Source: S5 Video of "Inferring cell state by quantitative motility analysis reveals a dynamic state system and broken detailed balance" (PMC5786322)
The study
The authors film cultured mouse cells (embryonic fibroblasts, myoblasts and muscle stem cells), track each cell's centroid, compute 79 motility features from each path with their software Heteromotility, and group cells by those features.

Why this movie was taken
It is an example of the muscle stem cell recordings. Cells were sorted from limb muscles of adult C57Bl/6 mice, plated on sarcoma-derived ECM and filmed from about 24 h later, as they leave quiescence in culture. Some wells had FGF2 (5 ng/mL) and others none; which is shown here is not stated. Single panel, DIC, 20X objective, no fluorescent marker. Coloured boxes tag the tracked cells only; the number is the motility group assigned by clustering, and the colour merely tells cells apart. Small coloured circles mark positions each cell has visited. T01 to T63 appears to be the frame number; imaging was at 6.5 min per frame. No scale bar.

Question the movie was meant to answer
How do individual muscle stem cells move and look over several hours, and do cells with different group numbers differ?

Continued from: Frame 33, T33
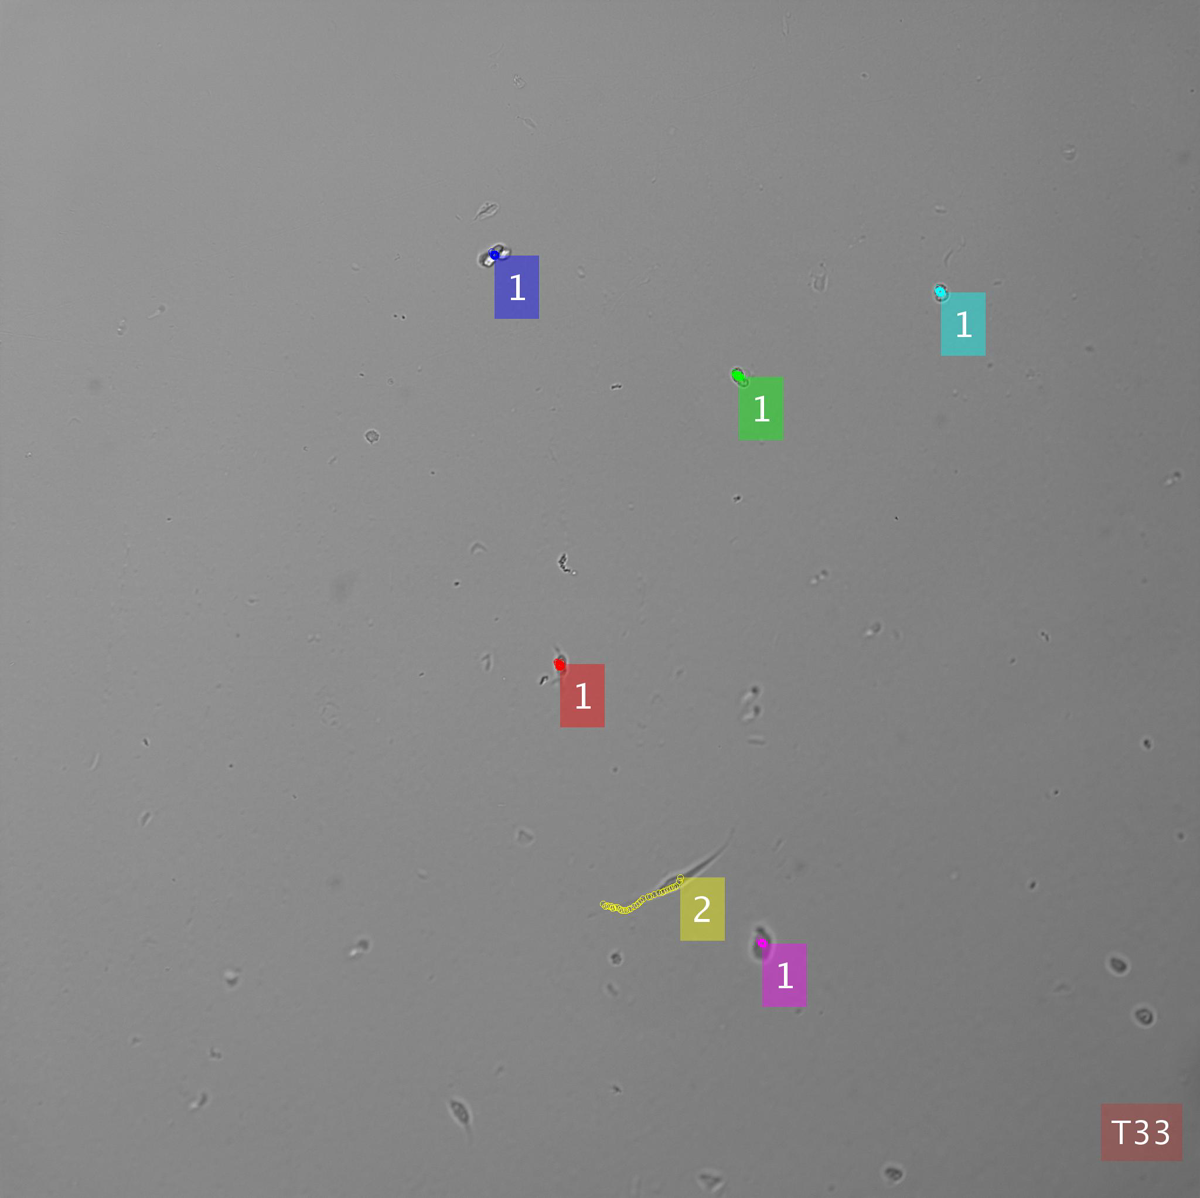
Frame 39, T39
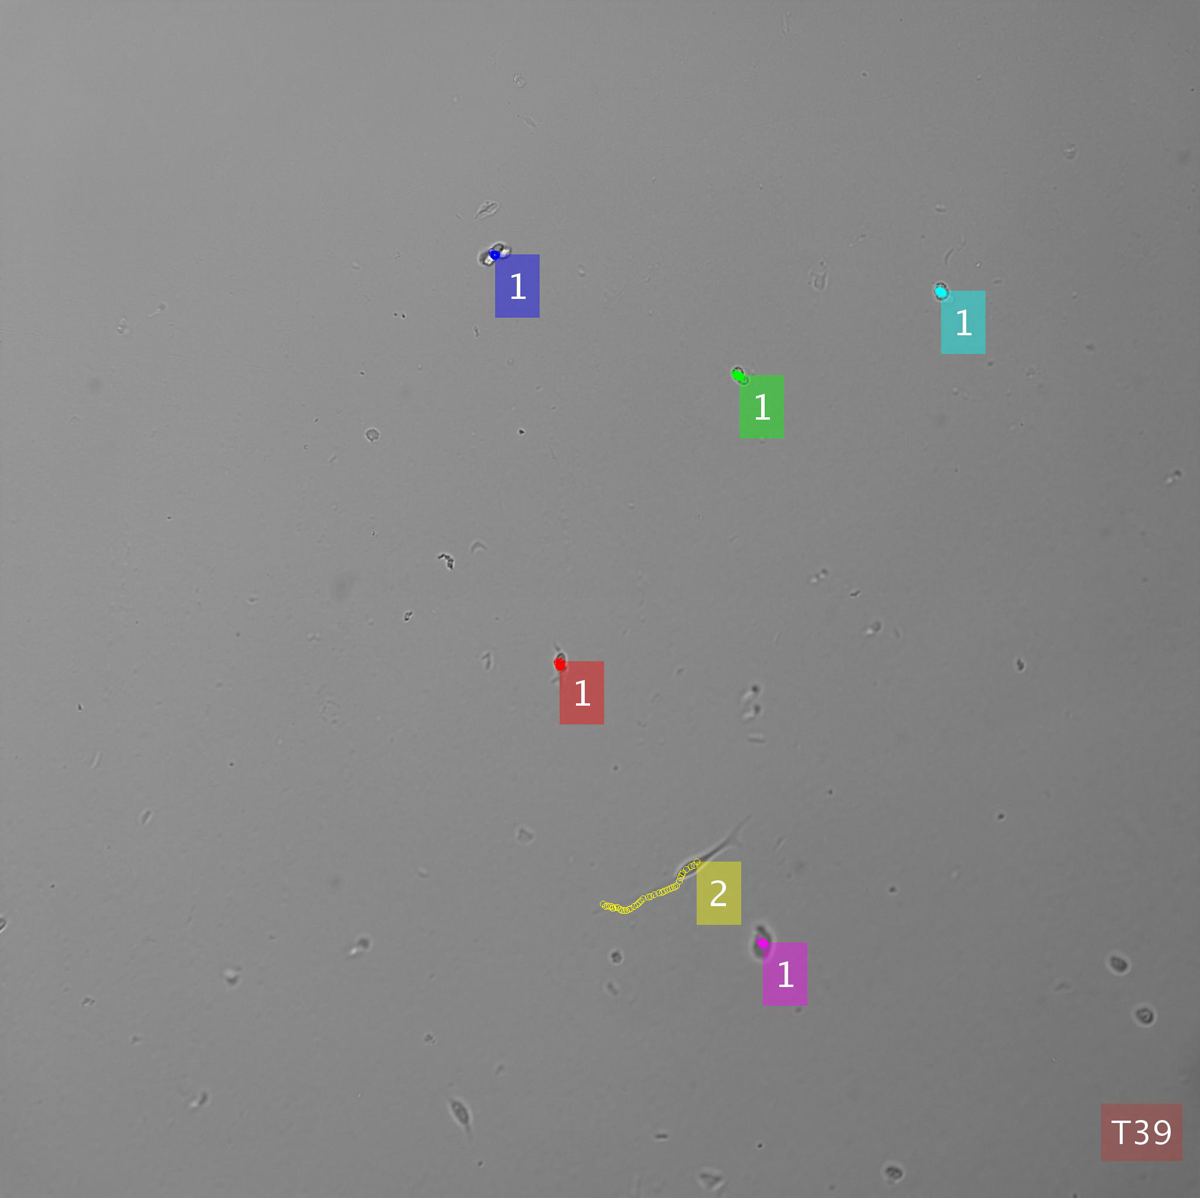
The group 2 cell's body has now followed the heading its front set, as expected if adhesions in the leading process hold while myosin tension draws the cell body forward. Over these 39 minutes the centroid and the leading tip advanced by similar distances and the back of the body moved up too, so the cell is displacing itself rather than stretching further. The centroid kept to the new course, so its last sideways step in the earlier interval was probably real steering rather than mainly an outline effect.

The front meanwhile forked. About 13 minutes ago two prongs of similar length spread from its tip; now the side prong is clearly shorter, while the steeper one has lengthened. Actin assembly was probably split between competing protrusions, and the cell is already favouring the one nearer its course.

The tracked group 1 cells remain in place, so the difference in displacement between the groups keeps growing. The spindle is now a compact, dark-rimmed cell. The round group 1 cell pushes out a pale, thin-walled bulge that shifts outward along its edge. It resembles a bleb, which rounded muscle precursors can make while healthy (PMC4773234) but dying cells make too.

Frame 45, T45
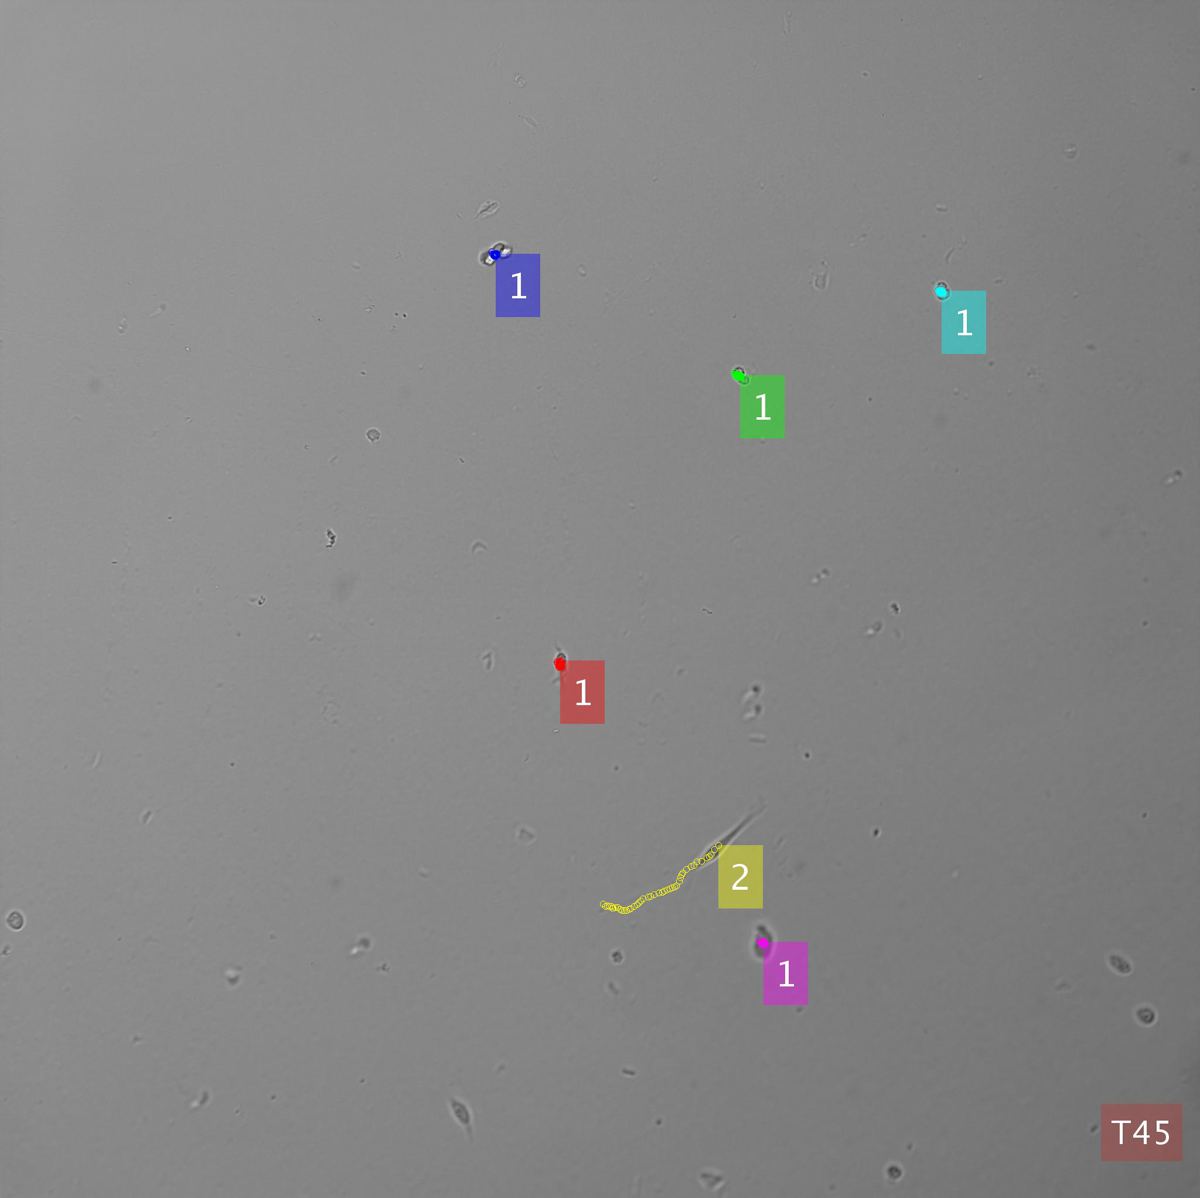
The group 2 cell has settled its forked front in favour of one process, and its body is catching up with that tip. Over these 39 minutes the side prong disappeared within about two frames, leaving a slim spindle, although the tip still sprouts short, thin points. The centroid advanced farther than the leading tip, so the cell shortened a little. Probably the side branch lost its adhesions or actin supply and was withdrawn, while myosin tension drew the body along the surviving process.

The fork did not lead to a sharp turn: the centroid kept its course and moved faster than in any earlier interval. A brief split front can therefore be settled without redirecting the cell. The thread at the oldest rear position has shrunk to a short remnant, its end having crept slowly forward, so it is probably being drawn in or breaking down rather than snapping off.

The tracked group 1 cells have not relocated. The former spindle stays rounded, the round cell's bulge is gone, and the refractile pair is unchanged, so the contrast between the groups persists after nearly five hours.

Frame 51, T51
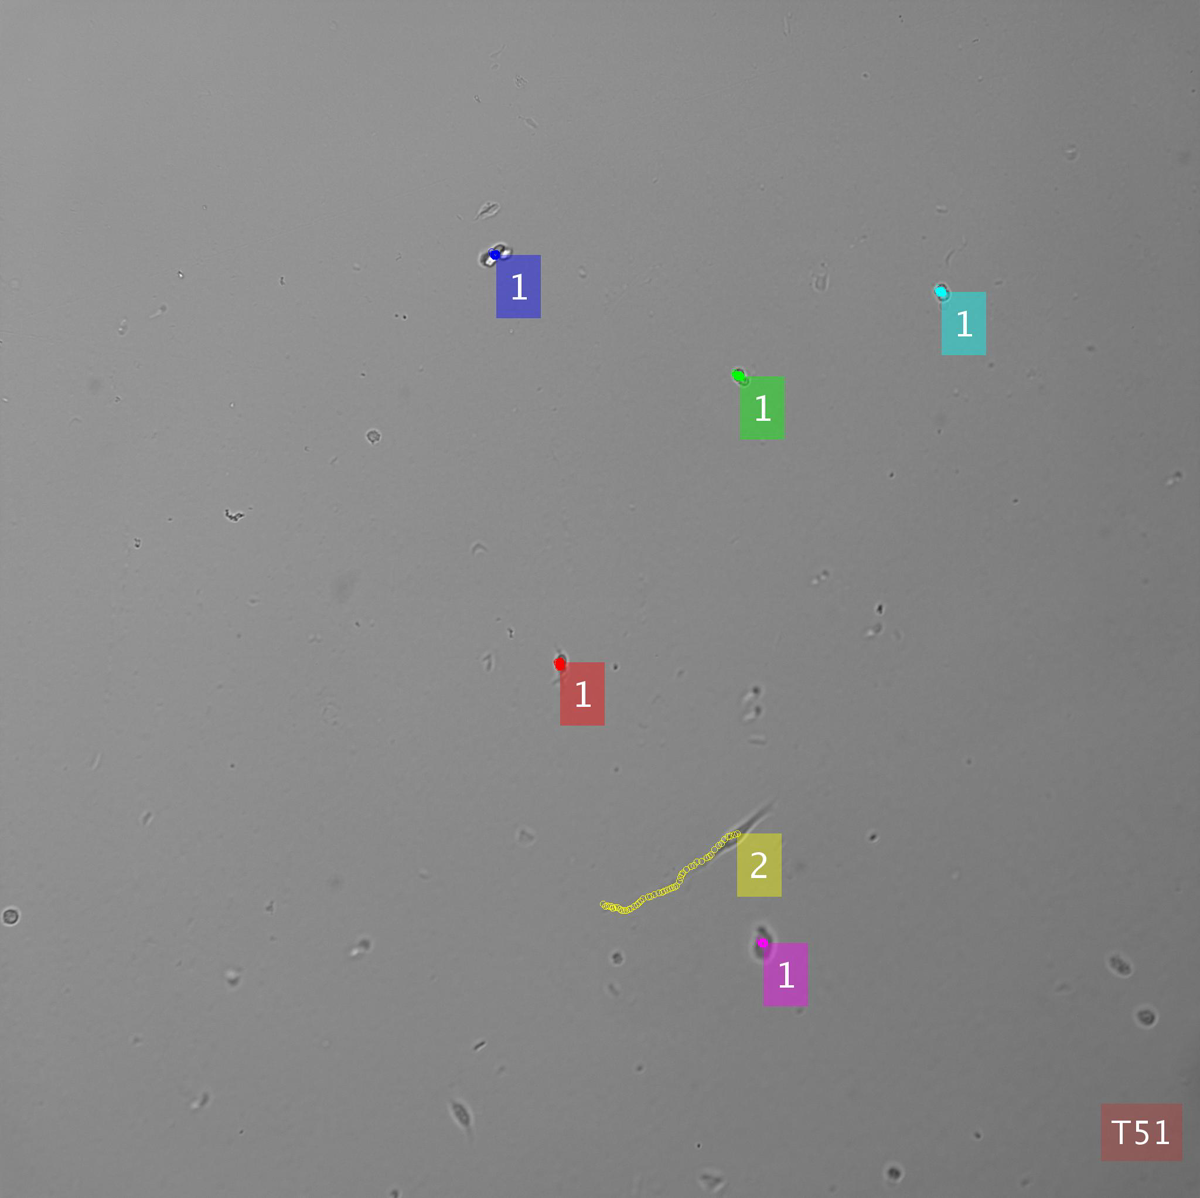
The group 2 cell is still crawling but slows late in these 39 minutes, while its body keeps closing on the leading tip. The centroid advanced nearly nine-tenths as far as in the previous interval; it moved at full speed for the first 20 minutes and about a third slower afterwards. The tip gained less ground, so the spindle has become a little shorter and its front broader. Along the way the tip put out and lost several short points. Myosin tension is probably still drawing the body along existing adhesions, while actin assembly at the front is spread among short-lived protrusions instead of lengthening one narrow tip. The pace is still well above that of the broad-fronted first hour, so shape alone does not set speed.

The last few centroid steps are shorter and veer slightly off the earlier line. This could begin another steering change, but a one-sided widening of the front would also shift the centroid, and the leading process has not clearly turned.

The tracked group 1 cells still do not relocate after about 5.4 hours, and the refractile pair is unchanged. The round cell again shows a faint, thin-walled ring at its edge, probably another bleb, so it changes shape without moving.

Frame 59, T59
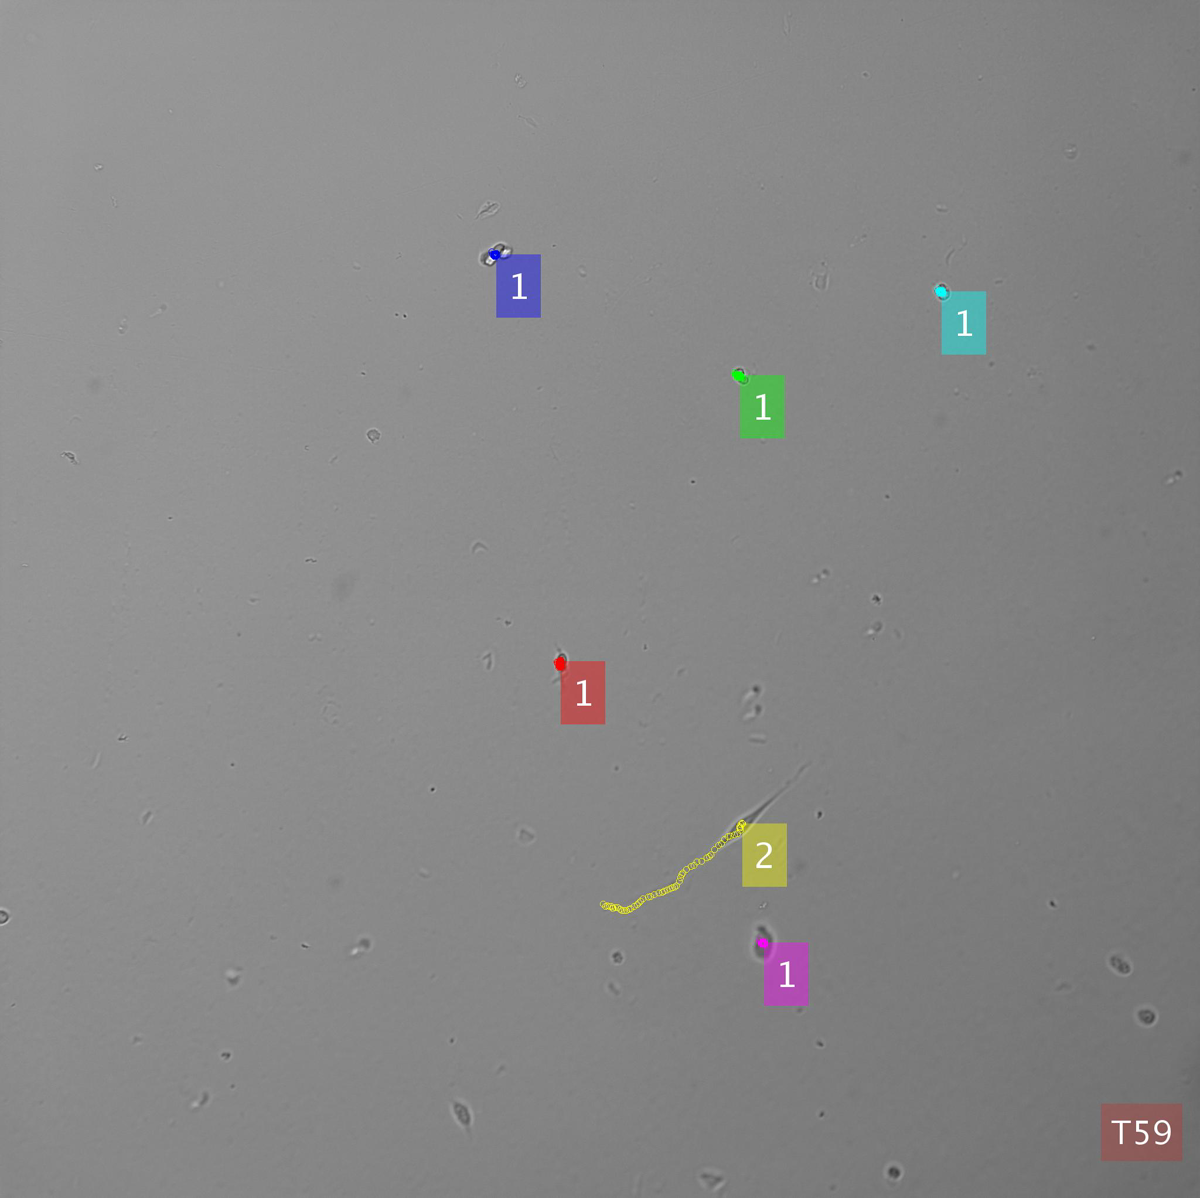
The group 2 cell has switched from drawing its body forward to extending its front, so it is stretching far more than relocating. Over these 52 minutes the leading process grew into a long, thin filament, its tip advancing roughly four to five times as far as the centroid, while the rear of the body barely moved. Actin assembly, perhaps with microtubule support, is probably lengthening one narrow process before its new adhesions can carry enough myosin tension to free the rear. An extension phase between T25 and T33 ended with the body following, so this stall could be one half of an extend-then-pull cycle.

The process lengthens along its existing heading, so the short, bunched and steeper centroid steps probably reflect the changing outline more than a turn, and the broad front was transient.

The tracked group 1 cells extend no comparable process and stay put; the group 2 cell now differs from them mainly in its protrusion, hardly in its displacement.

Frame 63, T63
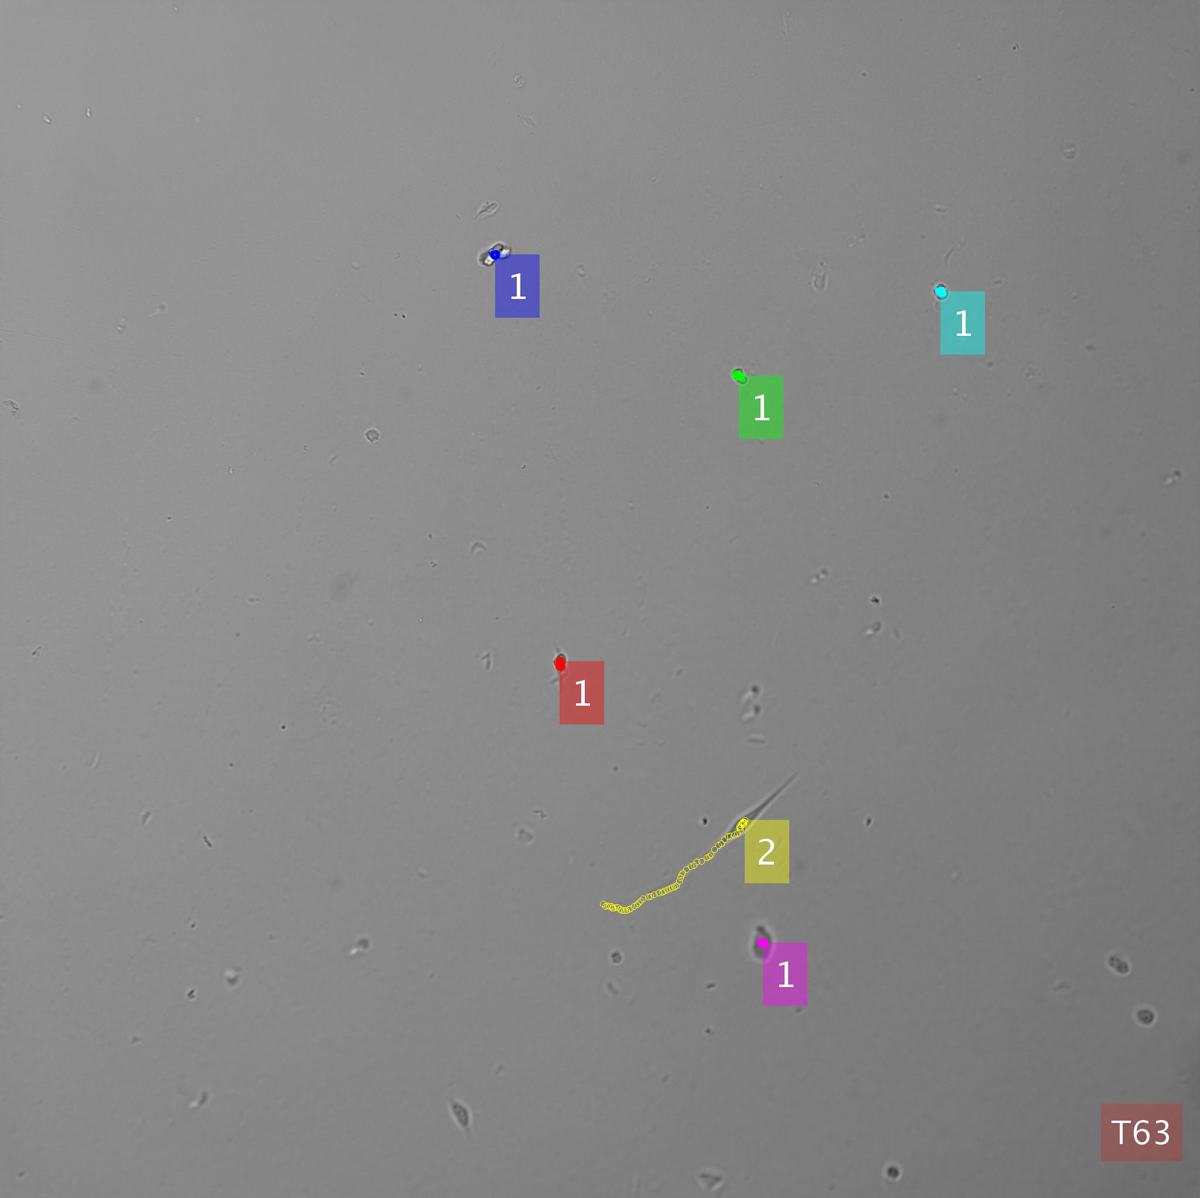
The group 2 cell is giving back part of its leading process instead of pulling its body along it. The filament still lengthened slightly at first, then lost its end in one quick step of about 6 minutes and changed little afterwards. Over these 26 minutes it ends about a fifth shorter, and the remaining process looks straighter and sharper. The centroid barely advanced and the body's rear held. Probably the newest tip adhesions were too weak to bear myosin tension, so the tip slipped back before the rear could release; local actin or microtubule disassembly could look similar. The extend-then-pull cycle suggested at T59 is therefore not completed here, although the body could still follow the part that held.

The five tracked group 1 targets remain in place after about 6.7 hours. They are not alike: the former spindle stays rounded, the round cell shows another faint bleb-like ring, and the refractile pair has not changed at all. The group 2 cell's long, mostly forward path includes crawling, steering and stalling, but one such cell cannot show that its group reflects a more activated state.

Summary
Muscle stem cells leaving quiescence gradually gain the ability to spread and crawl: actin assembly extends the front, integrins grip the matrix and myosin tension brings up the body. Those molecules are inferred here, since nothing is labelled. Over about 6.7 hours (T01–T63), one of six tracked targets migrated, covering nearly two of its own lengths. The group 2 cell began flattened with several points, then advanced behind a broad, thin front by T13 (1.3 h). It turned from T17 (1.7 h) as that front narrowed, and crawled on as a spindle by T25. Its front bent to a new heading by T33 (3.5 h), and the body followed by T39. A fork at its front peaked near T37 and was settled soon after T39; the cell was fastest around T39–T48. It then slowed, extended a long filament while its body nearly stalled by T59 (6.3 h), and lost about a fifth of it by T63. The five group 1 targets stayed in place, but three changed shape: a spindle lost its process and rounded up between T17 and T39, and an oval and a round cell formed pale, bleb-like bulges. No division was seen.

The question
The movie answers this partly. Movement differs clearly: the group 2 cell's net displacement is more than 30 times that of any group 1 target, which shift by no more than their own shape changes. The groups were assigned from motility, however, so this difference is partly built in and is not independent evidence of distinct states. Appearance separates them less well. The group 2 cell is spread and keeps remodelling its processes. One group 1 cell began as a spindle and rounded without moving, while in another muscle stem cell recording from this study (S6 Video) a group 2 cell rounded up and still travelled. Group 1 also mixes unlike things: remodelling cells, and a refractile pair and a dark compact body with no measurable change, which may be dead cells or debris. Later work links motility states to activation (PMC7225128), but with a single group 2 cell, no state marker and unknown FGF2 treatment, this movie cannot.

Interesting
1. The group 2 cell's leading process turned before its body (T25–T39). The tip may choose direction through local adhesion and actin assembly. I am fairly confident of the order in this cell, but not of the mechanism. Tracking tip and nucleus separately in many cells, with labelled actin and paxillin, would test it.

2. The same cell alternated body advance with front extension, and the last extension partly retracted in one step without the body following (T60–T61). Weak tip adhesions may make some extensions fail. Confidence is low, with few cycles seen. Adhesion imaging, varied laminin density and mild myosin inhibition could test this.

3. Low motility hid different behaviours. A group 1 spindle lost its process and rounded (T17–T39), and two others blebbed in place. Blebs can support spreading and migration in healthy muscle precursors (PMC4773234, PMC8523994) or mark dying cells. I am confident of the shape changes, but not of their cause. A viability dye, Pax7 and MyoD staining, EdU and longer filming would separate failing adhesion, late activation, death and debris.

